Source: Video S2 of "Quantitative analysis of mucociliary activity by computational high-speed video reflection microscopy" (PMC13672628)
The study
Human nasal epithelial cells, from healthy volunteers and people with primary ciliary dyskinesia, are grown at an air-liquid interface. The authors film the air-exposed mucus surface above the beating cilia and measure its motion with their Cilialyzer software.

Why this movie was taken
It is the preprocessed version of the example recording (Video S1) used to explain the analysis. Single panel, no stain. Grey level comes from reflected light: flat spots of mucus surface send more light back, inclined spots look darker. The video was stabilised and band-pass filtered in time at each pixel, removing static background and high-frequency noise. Such recordings were typically 3 s at 300 frames per second; this file's playback timing is not stated, and about half its frames are repeats. Donor and microscope are not stated for this clip. Scale bar 100 µm.

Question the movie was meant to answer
How is the surface motion organised in space and time, over what distance is it coordinated, and does it have a direction?

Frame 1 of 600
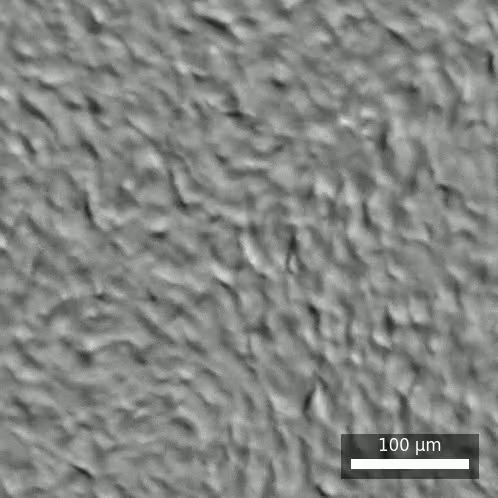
This is a cultured human nasal epithelium seen from its air side. In such epithelia, multiciliated cells each carry a few hundred motile cilia, roughly 7 µm long, whose axonemal dyneins use ATP to bend them about 5 to 15 times a second. Secretory cells supply the mucins of the overlying mucus, and a thin watery layer lets the cilia swing beneath it. Cilia coupled through this fluid beat slightly out of step with their neighbours, producing metachronal waves that help drive mucus and trapped particles along. Primary ciliary dyskinesia disrupts this beating.

Here the cilia are hidden, and the mucus surface reports on them through its tilt. Because the filter has removed static reflections, the pattern covering the whole field reflects changing surface slope, so the mucus is probably being agitated nearly everywhere. The surface is broken into short ripples, mostly 10 to 40 µm long, comparable to one or a few cells, rather than one wavefront spanning the field. Neighbouring ripples often share an orientation, which turns gradually across the sheet, suggesting local coordination whose axis varies. One frame cannot give beat frequency or wave direction, and wave direction need not match mucus transport; the following frames test how the ripples move.

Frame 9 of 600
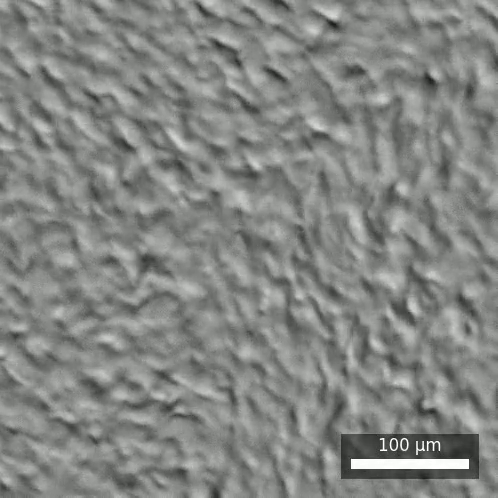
Under the mucus, the cilia are probably moving through part of their stroke. The surface tilt is redrawn across the whole field within eight frames: about half of the first pattern's resemblance is gone after four frames and none is left by this one, while activity stays equally strong. Ripples fade where they stood, and others form beside them. This looks more like changing ciliary phase than a mucus sheet carried bodily along, since ripples do not share one displacement. One trough in the upper part of the field shifts about 10 µm roughly across its long axis, while others mostly weaken in place, as expected of short travelling wavelets that soon lose coherence.

The regional arrangement outlasts the ripples: diagonal ones still fill one flank and steeper ones the other. Their axis is therefore probably set by the epithelium, perhaps by cilia alignment, as planar polarity does in other airway epithelia, although mucus stiffness could contribute. A common wave direction is not established, and too little of a cycle is sampled to judge beat frequency or net transport.

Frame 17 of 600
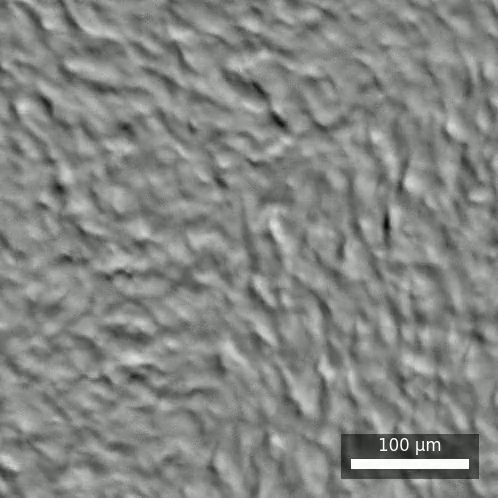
Cilia have probably reached the opposite part of their stroke, because over much of the sheet the mucus now tilts the opposite way from the first frame at the same places. Such a reversal in place is what half a beat would produce; it is incomplete, so patches are not all at the same phase. Several troughs in the upper field and centre reach about 40 to 50 µm, enough to bridge several cells, but ripples across the sheet are on average no longer than before. Local alignment has therefore not grown overall.

Two especially dark troughs, one on the diagonal flank and one among the steeper ripples, deepen late in the interval largely in place, so local tilt grows without the mucus being carried far. One bright ridge, by contrast, shifts about 9 µm across its length before weakening. This mixture could arise from short travelling waves that overlap and interfere.

The diagonal and steep domains persist, and a crease between them lasts through several redrawings of the ripples. Mucus is probably being strained there by differently oriented beating, though a fixed fold or strand could also hold it. Coordination therefore looks regional, and net transport remains unresolved.

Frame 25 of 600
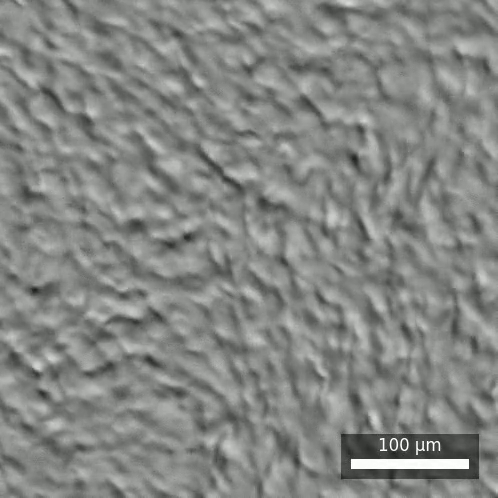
Cilia under one patch of the flatter-lying ripples are probably beating in a local metachronal sequence, because the mucus there now shows steady, shared movement. Three neighbouring arched troughs all advance about 10 µm the same way, roughly across their crests and toward the diagonal domain. The first breaks up during the advance, while the other two stay recognisable. Taken together, ripples across the flatter domain shift by a similar 8 to 9 µm in these eight frames, so the direction belongs to the domain and not only to these arches; it is still a weak tendency amid much disorder. It need not be the direction of mucus transport, especially as the filter suppresses slow drift.

Elsewhere coordination is still brief. The two deepest earlier troughs have relaxed, and a short diagonal trough has lengthened to about 50 µm almost in place at the end of the crease. Differing beat axes may focus strain there. The crease remains faintly visible. As the filter removes static features, a motionless fold alone would not explain it; the mucus there is more likely being rocked by ciliary beating.

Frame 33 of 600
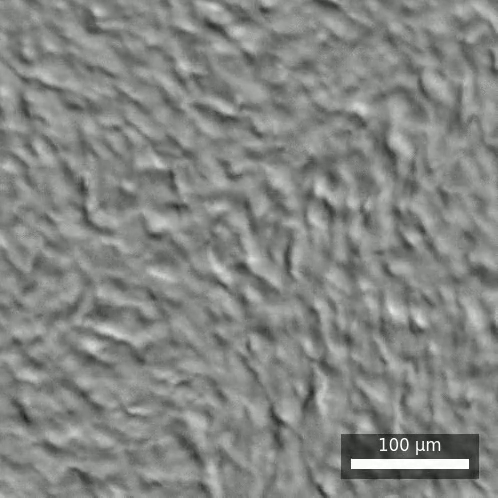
The cilia have now probably completed about one beat: the mucus over much of the field is tilted much as it was in the first frame, after passing through the opposite tilt midway. The match is partial, so the rhythm is shared in its approximate timing but each patch returns slightly differently.

In the flatter domain, one arched trough fades, and a neighbouring trough and the bright ridge beside it change contrast and outline with little shift. Individual crests are thus rocked and reshaped. The domain's ripples taken together nevertheless advance another 10 µm or so toward the diagonal domain, so the direction seen before continues as a bias among short wavelets rather than as one unbroken wave train. A travelling wave mixed with a standing or oppositely moving one would look like this.

In the nearby diagonal domain, a dark spot grows into a bent trough about 50 µm long, its corner staying almost fixed. Tilt is therefore recruited along several cells' width without bulk mucus displacement; differing beat axes or stiffer mucus could pin the corner. The long diagonal trough by the crease relaxes early, and the crease itself becomes hard to trace. The steep domain keeps its orientation, so the regional axes remain the most stable feature.

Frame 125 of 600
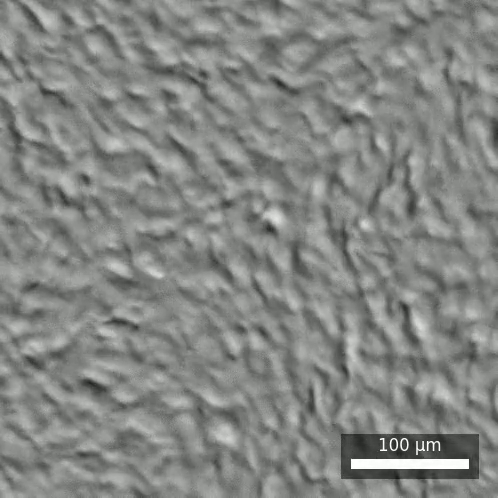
The cilia are probably keeping a regular local rhythm. Late in this interval, the mucus tilts strongly again at the same places about 32 file frames apart: a bright spot near the inner edge of the steep domain fades and re-forms within a few micrometres, and two steep troughs nearby also recur. Mucus carried steadily along would not be expected to return like this, whereas mucus rocked by repeated ciliary strokes would. The surrounding ripples match less well, so phase is only partly preserved, and playback timing is too uncertain to give a beat frequency.

Between those returns, a smooth trough of about 70 to 100 µm spans the field's centre, then vanishes. Either brief phase alignment across many cells or stiff mucus spreading the load could produce it.

After many beats, the diagonal, flatter and steep domains remain at similar contrast. This strengthens the case that the epithelium sets their axes, although persistent mucus structure could contribute. Net transport remains unresolved.

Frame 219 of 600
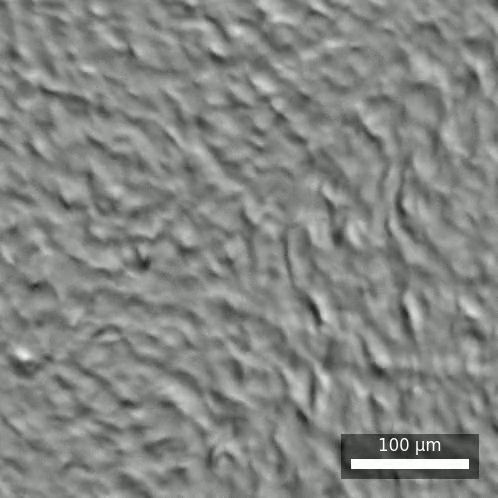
The cilia have kept their rhythm and regional axes through many more beats. The diagonal, flatter and steep domains remain at similar contrast, so the tissue's state is essentially unchanged.

What strengthens is the evidence for a similar beat period across the sheet. Over the last 32 file frames, the mucus returns to a similar tilt at several separate sites: a bright-dark pair in the flatter domain, a dark spot nearer the centre, and troughs in the steep domain. These sites span over 200 µm, but the return of the field as a whole is still only partial, no better than a few beats ago. Their cilia therefore probably beat at similar frequencies; that does not show that distant sites hold a fixed phase relation to one another, and the filter itself favours rhythms near this one. Mucus could couple neighbouring sites mechanically.

Between returns, a dark spot in the steep domain deepens and fades with little displacement, again suggesting rocking. Along the diagonal-steep border, an oblique band about 100 µm long changes from dark to bright, then weakens. Differently oriented beating may flex the mucus there, but net transport remains unresolved.

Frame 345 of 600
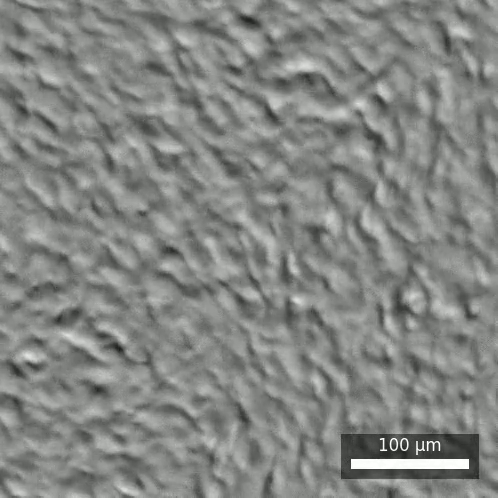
The cilia are still working in the same state: the diagonal, flatter and steep domains keep their axes and similar overall contrast, although some long troughs near the steep domain's inner edge are less prominent at this moment.

One site holds its beat-like return over a longer stretch. In the flatter domain, the bright-dark pair noted earlier is strong again within about 5 µm of its former place, roughly four 32-frame cycles later. It also matches its state one cycle earlier, as do an arch in the upper field and a ring-like spot in the steep domain. The pair is unusually steady: over the same four cycles the sheet as a whole has lost all resemblance to its earlier tilt pattern, although it still partly repeats from one cycle to the next. Most patches therefore probably drift in phase against one another, while a few groups of cells keep regular time. A fixed group of strongly beating cells could drive such a site, though a pinned mucus strand could do the same. If these sites mark structures within the mucus, it has drifted little here; if the cells impose them, mucus could still be sliding past.

Within the latest cycle, a bright band about 60 µm long near the centre breaks up and part of its area later turns dark, consistent with local rocking.

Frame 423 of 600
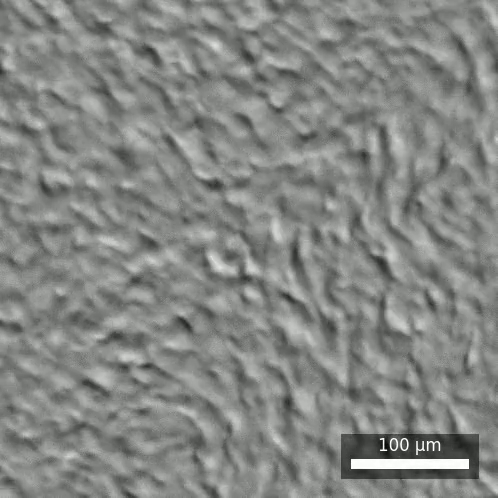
The cilia are still beating with the same regional organisation: the diagonal, flatter and steep domains keep their axes and similar contrast, so there is no sign of slowing or reorganising.

One beat-like cycle now shows both halves of the rocking. Near the steep domain's inner edge, mucus forming a dark trough about 30 to 40 µm long tilts the opposite way and turns bright about half a cycle later, then is dark again within a few micrometres after 32 file frames. Cilia under several cells are probably pushing that patch to and fro in a stroke-and-recovery rhythm, although the filter also favours such alternation. Neighbouring steep troughs recur too, but less exactly.

The crease along the diagonal-steep border reappears in oblique stretches, together spanning more than 200 µm, so I discounted a lasting structure too soon. A mucus fold or strand flexed by differently oriented beating is plausible, as is a boundary between cilia alignments. Net transport remains unresolved.

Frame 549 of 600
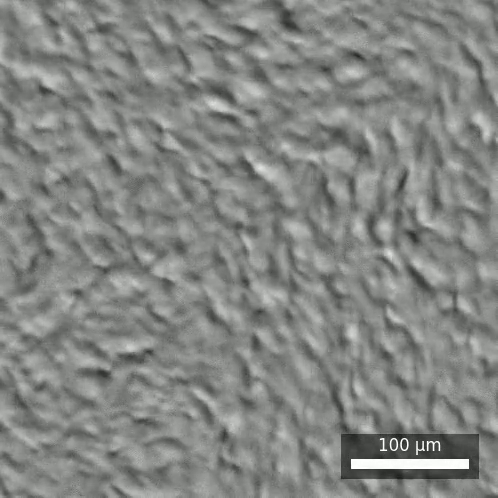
The cilia are still beating in the same regional pattern: the diagonal, flatter and steep domains keep their axes and similar contrast, with no sign of fatigue or reorganisation.

Their local rhythm repeats without being identical from beat to beat. In the steep domain, a short dark trough fades and returns within a few micrometres after 32 file frames, and a narrow upright trough farther out returns shorter. The trough I followed near the inner edge reappears about three cycles later, close to its old position, but is only faint one cycle after that. The same cells probably drive each site, with slightly varying stroke, phase or mucus loading.

A dark oblique line about 150 µm long crosses the upper field late in the cycle, then is largely gone four file frames later. This fits a mucus fold or strand being flexed, though brief phase alignment could also produce it. Net transport remains unresolved.

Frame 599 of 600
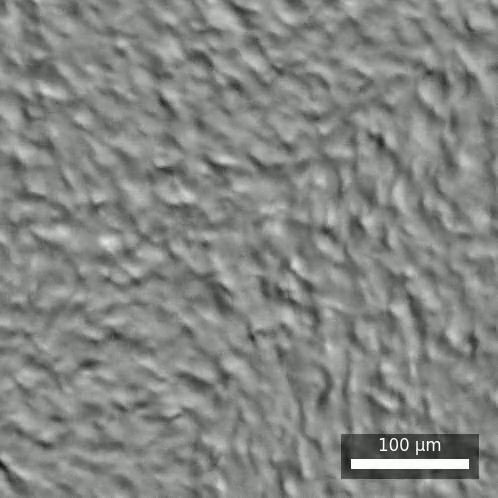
The cilia keep beating to the end of the clip with the same regional organisation and no visible slowing. Their rhythm returns at three sites in the steep domain: a narrow trough, a dark spot and an oblique trough all re-form within about 5 µm of where they stood 30 to 34 file frames earlier. The last tilt pattern over the whole field also matches its state one cycle before about as well as in earlier cycles, which is only partly, so local beating stays rhythmic while phase and loading probably vary.

An oblique line about 100 to 130 µm long recurs in nearly the same place along the diagonal-steep border at several phases of this cycle. A mucus fold or strand flexed by cilia could explain this, but so could a fixed boundary between cilia alignments, since ripples of other orientations also favour fixed places.

Overall, ripples span one to several cells, while shared axes extend across roughly 100 to 200 µm. Wavelets move in many directions, yet most of the sheet shares a weak bias: the pattern tends to advance about 8 to 9 µm in eight frames, from the flatter toward the diagonal domain and the same way elsewhere. Net transport cannot be read from the filtered surface, and persistent beating alone does not establish donor health.

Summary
Hidden motile cilia rock the mucus above this nasal epithelium, and changing surface tilt reports their rhythm. From frame 1 to 599, the diagonal, flatter and steep domains keep their axes and activity. The field partly repeats every 33 frames throughout, so there is no slowing; half a cycle apart, the tilt largely reverses (frames 1, 17 and 33). Ripples are mostly 10 to 45 µm long and about 28 µm apart. Some advance about 10 µm, as in the flatter domain by frame 25, while others tilt and relax in place.

Beat-like periods vary by place, mostly from 32 to 36 frames, in a pattern that persists between the two halves of the movie. On the kymograph, near the steep domain's outer edge, one patch about 30 µm long rocks about 20 times, every 29 to 30 frames, and stays in place, while a neighbouring stretch repeats every 36. If the file spans 3 s, these are about 7 and 5.5 Hz; if its frames are the 300-per-second originals, about 10 and 8 Hz. Both fit the 5 to 17 Hz reported for human nasal cultures at 37 °C [PMC12193728].

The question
In time, motion is rhythmic, but patches lose step: after about four cycles the field no longer resembles itself, although a few sites do (frames 219 and 345). In space, coordination is nested. Phase is shared over roughly 20 to 30 µm, about one ripple spacing, while ripple axes are shared over 100 to 200 µm. Such disorder, with correlation lost within one wavelength, is also known from excised animal tracheas [PMC8827335].

There is a direction, though a weak one. About 80% of the sheet has a wave component running from the flatter toward the diagonal domain, and the pattern advances 8 to 11 µm in eight frames that way in every part of the movie. The slanted bands on the kymograph agree. Wavelets still point many ways, so this is a mean direction, not one wavefront. Filtering hides net transport here. In the unfiltered recording of the same field, the static texture moves less than about 0.3 µm, so no mucus-borne drift is visible; that texture may instead belong to fixed surface relief, and smooth mucus could slide unseen. In tracheas of six animal species, transport follows the mean wave direction [PMC8827335]; this clip cannot test that.

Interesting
First, adjoining stretches of the kymograph line differ in frequency by about 20%, and their bands meet irregularly, especially around frames 240 to 340. Cilia there may be weakly coupled or carry different mucus loads. I am fairly sure of the difference, unsure of its cause. Frequency and phase maps from raw video, before and after washing off mucus, would test this.

Second, the 30 µm patch switches sharply from bright to dark, then recovers gradually. The unfiltered recording shows the same asymmetry, so the filter did not create it. This could reflect unequal power and recovery strokes, or nonlinear reflection from tilted mucus; other places show the opposite sense, so brightness alone does not identify the stroke. I am sure of the asymmetry but have low confidence in a stroke origin. Side-view imaging of cilia with simultaneous reflection would separate these.

Third, an oblique crease recurs along the diagonal-steep border (frames 25, 423 and 599). A flexed mucus strand or a boundary between cilia alignments could produce it. I am fairly sure it recurs, unsure why, as ripples of other orientations also favour fixed places. Mucin labelling, mucus removal and basal-body staining would distinguish them.

